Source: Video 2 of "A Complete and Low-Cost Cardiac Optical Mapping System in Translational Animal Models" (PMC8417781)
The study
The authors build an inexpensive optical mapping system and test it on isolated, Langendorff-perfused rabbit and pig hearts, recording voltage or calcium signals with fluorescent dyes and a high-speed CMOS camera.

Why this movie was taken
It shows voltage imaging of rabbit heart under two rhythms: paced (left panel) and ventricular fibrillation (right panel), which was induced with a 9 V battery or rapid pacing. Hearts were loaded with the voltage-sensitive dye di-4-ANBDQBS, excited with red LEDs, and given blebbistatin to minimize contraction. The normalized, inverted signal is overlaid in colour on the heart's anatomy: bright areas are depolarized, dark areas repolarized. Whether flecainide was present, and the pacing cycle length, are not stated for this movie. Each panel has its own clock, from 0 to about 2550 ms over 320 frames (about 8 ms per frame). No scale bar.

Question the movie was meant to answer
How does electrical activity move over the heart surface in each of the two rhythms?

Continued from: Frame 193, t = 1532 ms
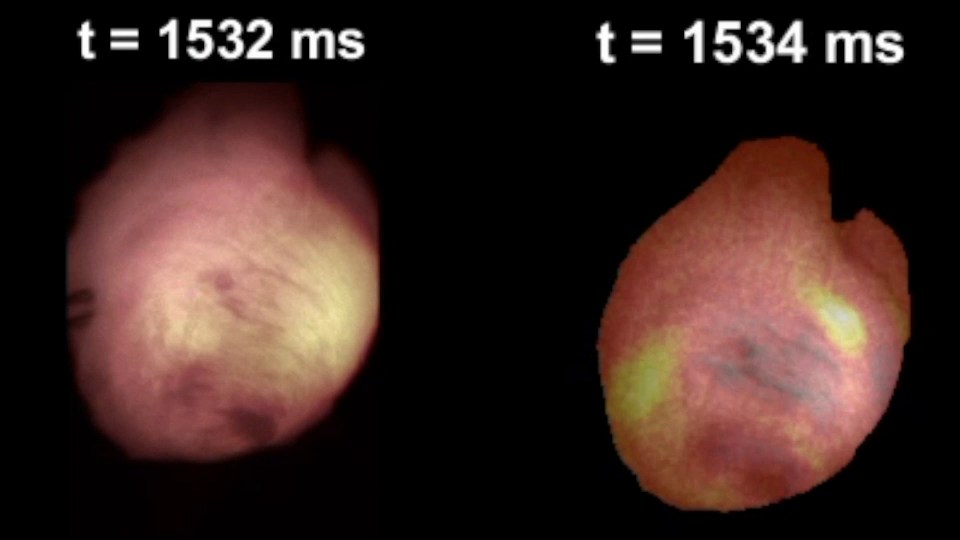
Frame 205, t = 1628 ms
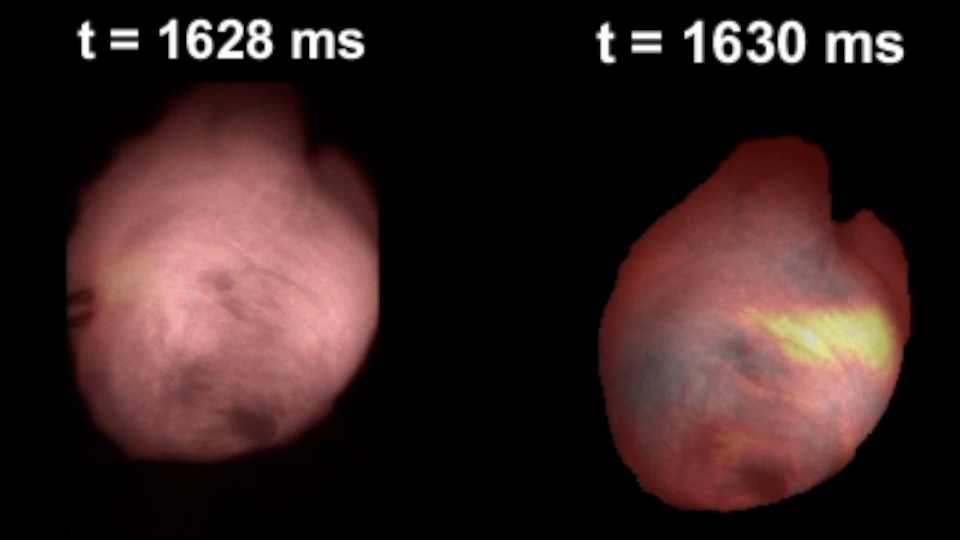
In the fibrillating heart, activity from the opposite flank, mid-ventricle and flank edge comes together in one renewed flank wave. The opposite-flank patch enlarges by 1550 ms while the basal flank repolarizes, and by 1582 ms its depolarization is continuous with mid-ventricle. At 1590–1598 ms flank-edge myocytes fire separately, about 112–120 ms after that edge last fired, before the mid-ventricular streaks reach them. The streaks, probably following fibres, meet this patch by 1606–1614 ms, as the opposite flank recovers, and by 1630 ms they form a broad wedge re-exciting muscle at or beside the basal-flank patch of 1534 ms. A surface link from the opposite flank is therefore visible, which supports re-entry, but the flank did not need it: its edge fired on its own cycle first. Mid-ventricular streaks were also already present at 1550 ms, so deep breakthrough remains possible. The glow reaching the great vessels from 1550 to 1598 ms is a normalization effect, so weak signal then is unreliable.

In the paced heart, the opposite flank reaches rest by 1564 ms, and an eighth wave is faint beside the electrode at 1628 ms, 239 ms after the seventh.

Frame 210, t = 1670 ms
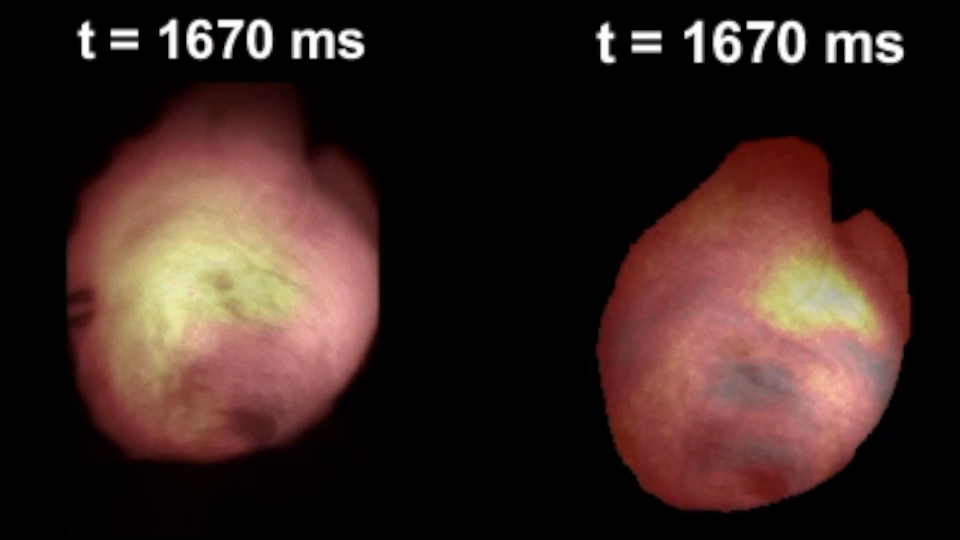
In the fibrillating heart, the renewed flank wave turns toward the base. Between 1630 and 1670 ms its front advances into repolarized basal muscle, while the mid-ventricular tip and flank-edge end recover, rounding the wedge into a patch. That order repeats the flank-to-base direction of earlier cycles. The wave does not curl back into the recovered mid-ventricle, so it still closes no visible circuit. Its core stays depolarized for at least 40 ms, so the wave is short because it travels slowly as well as because action potentials are brief.

Below it, beyond a strip of repolarized muscle, lower-flank myocytes depolarize weakly from 1646 ms and more clearly by 1662–1670 ms. No front visibly joins them, so this could be the next cycle's start or a deep breakthrough. Weak signal along the opposite flank and base may be a normalization effect.

In the paced heart, the eighth wave passes mid-ventricle by 1670 ms as one continuous front, moving roughly three times faster than the fibrillating wave's baseward edge and also running down the pacing flank.

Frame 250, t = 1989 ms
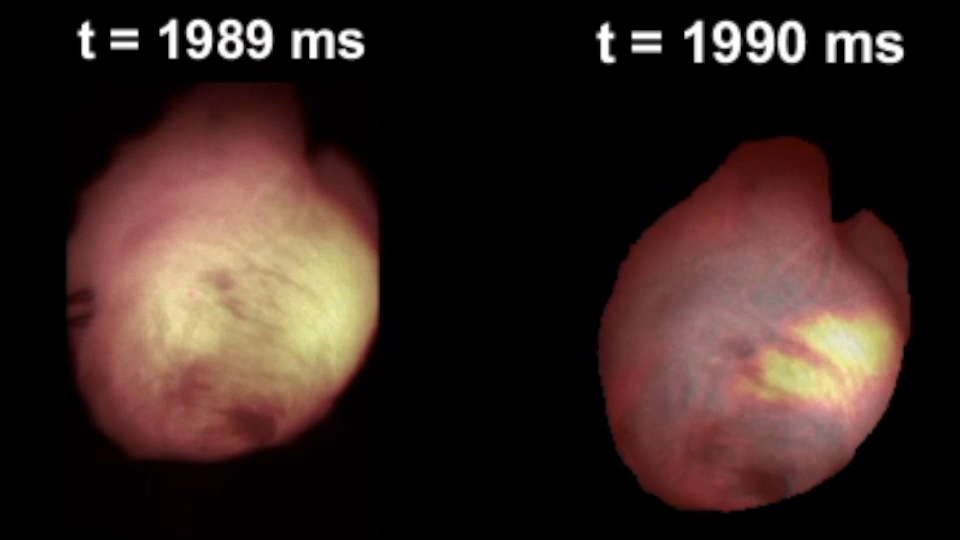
In the fibrillating heart, the flank keeps its roughly 120 ms cycle with narrow waves. One leaves the flank edge at 1726 ms and reaches the basal flank by 1742–1758 ms; the next starts near 1838 ms and lies beside the auricle by 1870–1886 ms; a third begins at the lower flank at 1942–1958 ms and is broad by 1974 ms. The apex fires in step, near 1726, 1846 and 1966 ms. Mid-ventricle is also re-excited, at 1726 and about 1830 ms, where deep breakthrough and surface re-entry fit equally well.

From 1902 to 1934 ms only a narrow mid-ventricular streak, probably following fibres, stays bright between two recovered areas. At 1990 ms the pattern is reversed: two bands fill those areas, while the muscle that carried the streak is the quiet gap between them. Those myocytes were probably still refractory, splitting the next wave, though weak coupling across fibres could help. Recent activity can thus set where later waves break. The glow reaching the great vessels at 1774, 1886 and 1934 ms is a normalization effect.

The paced ventricles rest by 1829 ms, and a ninth wave, under way by 1885 ms, covers most of the surface by 1932 ms. The pacing flank recovers first at 1989 ms.

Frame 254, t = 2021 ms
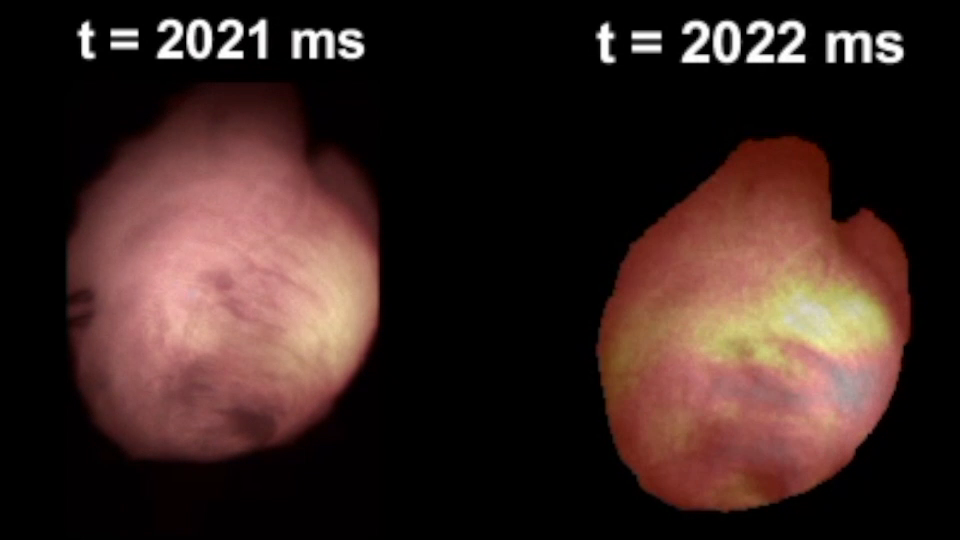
In the fibrillating heart, the split wave rejoins around one end of the quiet strip. The lower band recovers first at the lower flank, while its inner end excites mid-ventricular myocytes by 2006–2014 ms. By 2022 ms depolarization has passed around the strip's inner tip and merged with the upper band. Meanwhile the upper band moves slowly toward the base, leaving repolarized lower-flank muscle behind, so the flank-to-base route continues, now as a broad wave.

The strip's outer part stays quiet for over 30 ms between excited bands. Refractoriness alone, which I favoured at 1989 ms, is therefore less convincing; weak coupling across fibres probably contributes. The wave bends around an obstacle but completes no circuit, and deep breakthrough could also have excited mid-ventricle. Depolarization on the opposite flank and at the apex from 2014 ms is too weak to interpret.

The paced ventricles keep repolarizing, with the opposite flank again last at 2021 ms.

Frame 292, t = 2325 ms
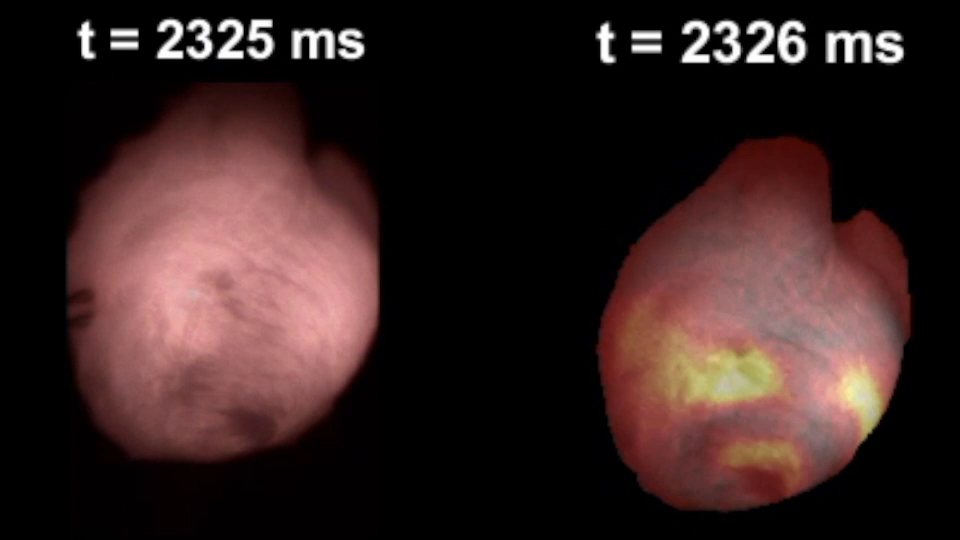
In the fibrillating heart, one wave makes an almost complete turn on the visible surface. From the basal flank it spreads over the base by 2038 ms, arcs around the opposite-flank side of mid-ventricle by 2054 ms, gathers as a patch there by 2070 ms, runs just apical of mid-ventricle at 2086 ms and joins the flank by 2102 ms. Flank muscle excited at 1974 ms is thus excited again about 128 ms later, with a visible path between. This is the strongest evidence so far for surface re-entry. A separate wave, however, climbs from the apical flank at 2038 ms and fires the flank edge by 2078–2086 ms, before the circling front arrives. The circuit therefore need not drive the flank, which fires near 2093 and 2213 ms on its usual 120 ms cycle.

The joined wave moves baseward by 2118 ms and breaks up by 2134 ms, so no second turn follows directly. Weak activity over the base at 2278 ms reaches the opposite flank by 2294 ms and mid-ventricle by 2326 ms, where separate lower-flank and apical patches coexist with it.

The paced ventricles conduct a tenth wave from the same flank, visible at 2125 ms, and rest by 2278 ms. They remain quiet at 2325 ms, as expected before a stimulus due near 2345 ms.

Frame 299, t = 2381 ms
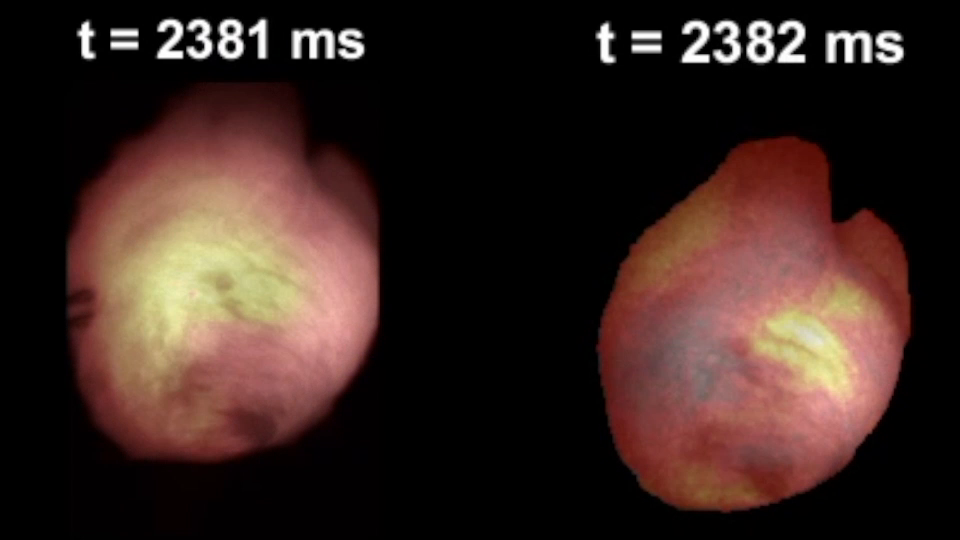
In the fibrillating heart, two waves merge and make most of a U-turn. The mid-ventricular wave, which came from the opposite flank, runs outward to meet the lower-flank wave by 2334 ms, while myocytes behind it repolarize from the opposite-flank side. The joined wave then turns baseward, and by 2366 ms its basal arm points back inward, its tip creeping slightly further by 2382 ms as the lower flank recovers. At 1670 ms a similar wave did not curl back; this one partly does, in the same rotational sense as the turn at 2022–2102 ms, which strengthens surface re-entry. It has not yet re-excited its starting muscle, though, and the flank patch fired on its own cycle before the merger. The slow inward arm lies along visible streaks, probably fibres, and may be limited by strong curvature or refractory muscle. Weak signal at the opposite basal flank and apex is uncertain.

The paced ventricles start an eleventh wave at 2342 ms, as predicted, reaching beyond mid-ventricle and down the pacing flank by 2381 ms.

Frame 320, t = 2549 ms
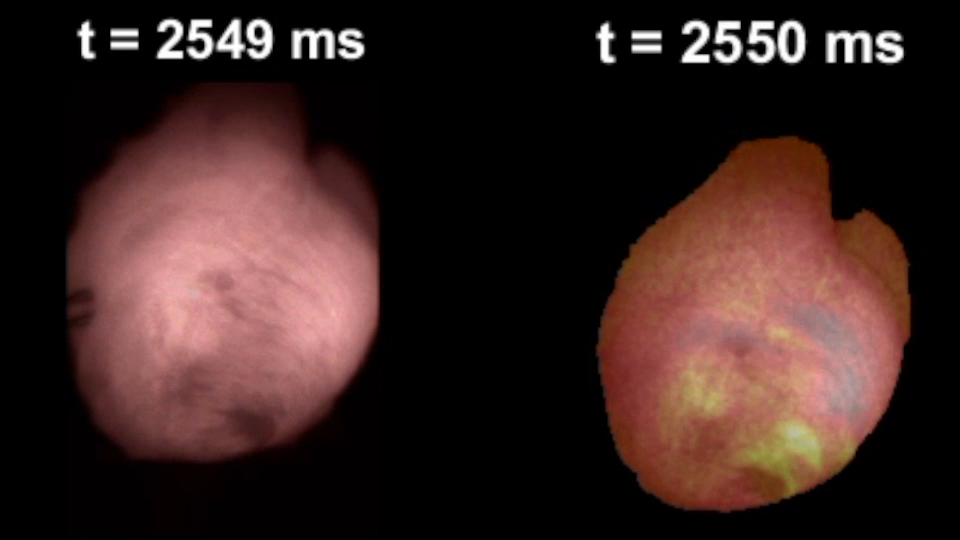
In the fibrillating heart, the wave completes a surface turn but does not start another. From the flank it reaches the basal flank weakly by 2398–2406 ms and the base by 2414 ms. By 2438–2446 ms a broad, bright band extends toward the opposite flank and bends apically around recovered flank muscle, a stronger base crossing like those at 742 and 2038 ms. By 2454–2462 ms it re-excites muscle beside mid-ventricle on the opposite-flank side that was depolarized near 2300 ms and has since recovered, closing a loop of about 150–160 ms. The loop is slower than the flank's 120 ms cycle, and the patch fades by 2494 ms, so this circuit probably does not sustain the rhythm by itself. The weak link at 2398–2406 ms leaves some doubt.

Flank-edge myocytes fire again at 2446–2462 ms, on schedule, and that wave reaches the basal flank by 2494 ms. This time it fades by 2550 ms without crossing, perhaps because basal muscle is still partly refractory. The apical flank fires at 2414 and 2526 ms, each time followed by activity nearer the apex.

The paced ventricles finish their eleventh beat, the opposite flank recovering last, and rest by 2525 ms, before a stimulus due near 2580 ms.

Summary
Ventricular myocytes fire through sodium channels and excite neighbours through gap junctions, then stay refractory until repolarized. Timing and recovery therefore decide whether a wave dies out or finds new muscle to excite.

In the paced heart, every wave starts at the same flank, presumably beside the electrode, on average 237 ms apart (206, 445 and 685 through 2342 ms). It crosses in about 60 ms; recovery follows the same order in about 30 ms, because action potentials are longest near the pacing site, and the muscle rests before the next beat.

In the fibrillating heart, the flank and apex fire about every 120 ms (8.4 Hz), with waves climbing the flank toward the base on almost every cycle (for example 862–974, 1110–1182, 1222–1286 and 1726–1758 ms). Mid-ventricle and base are less regular. Flank waves last only about 50–65 ms at half-height and travel about a third as fast as paced ones, which probably lets several coexist.

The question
Paced activity spreads from one flank to the other as a single continuous front, then leaves the surface at rest. Fibrillating activity moves as separate, changing patches with repolarized muscle between them, along a recurring flank-to-base route and sometimes across the base (742, 2038 and 2438 ms).

What sustains fibrillation is unresolved. Waves visibly circle mid-ventricle about once at 1974–2102 and 2294–2462 ms, but no immediate second turn follows, and the flank edge fires before the circling wave arrives. Patches without a visible leading front (22–30, 1174 and 1414 ms) suggest breakthrough from deeper muscle. Hidden and deep muscle is not imaged, frames are about 8 ms apart, and frame-by-frame normalization makes weak basal signal unreliable.

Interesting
1. The flank and apex keep one steady 120 ms cycle while mid-ventricle and base do not. A stable source near the apical flank margin, out of view or deep, may drive the rest. I am confident of the rhythm, much less of its source. Published blebbistatin-treated rabbit hearts fibrillate at a similar 9 ± 2 Hz, against 15 ± 4 Hz without it (PMC7264405), so the drug may slow this rhythm. Panoramic mapping, transmural electrodes and local ablation could locate the source.

2. Basal-flank waves alternate broad and narrow from about 695 to 1286 ms, then less regularly. Incomplete recovery after each broad wave could cause this. Confidence is moderate, because display scaling changes between frames. Mapping raw fluorescence would test it.

3. Waves stall at a persistent inner flank edge (1134–1166 ms) and bend around a quiet strip (1990–2022 ms). Fibre-dependent weak coupling may act as a functional barrier. I am fairly sure that conduction stalls, but unsure why. Pacing across and along the strip at slow and fast rates, followed by fibre and connexin-43 imaging, would separate structural barriers from refractoriness.

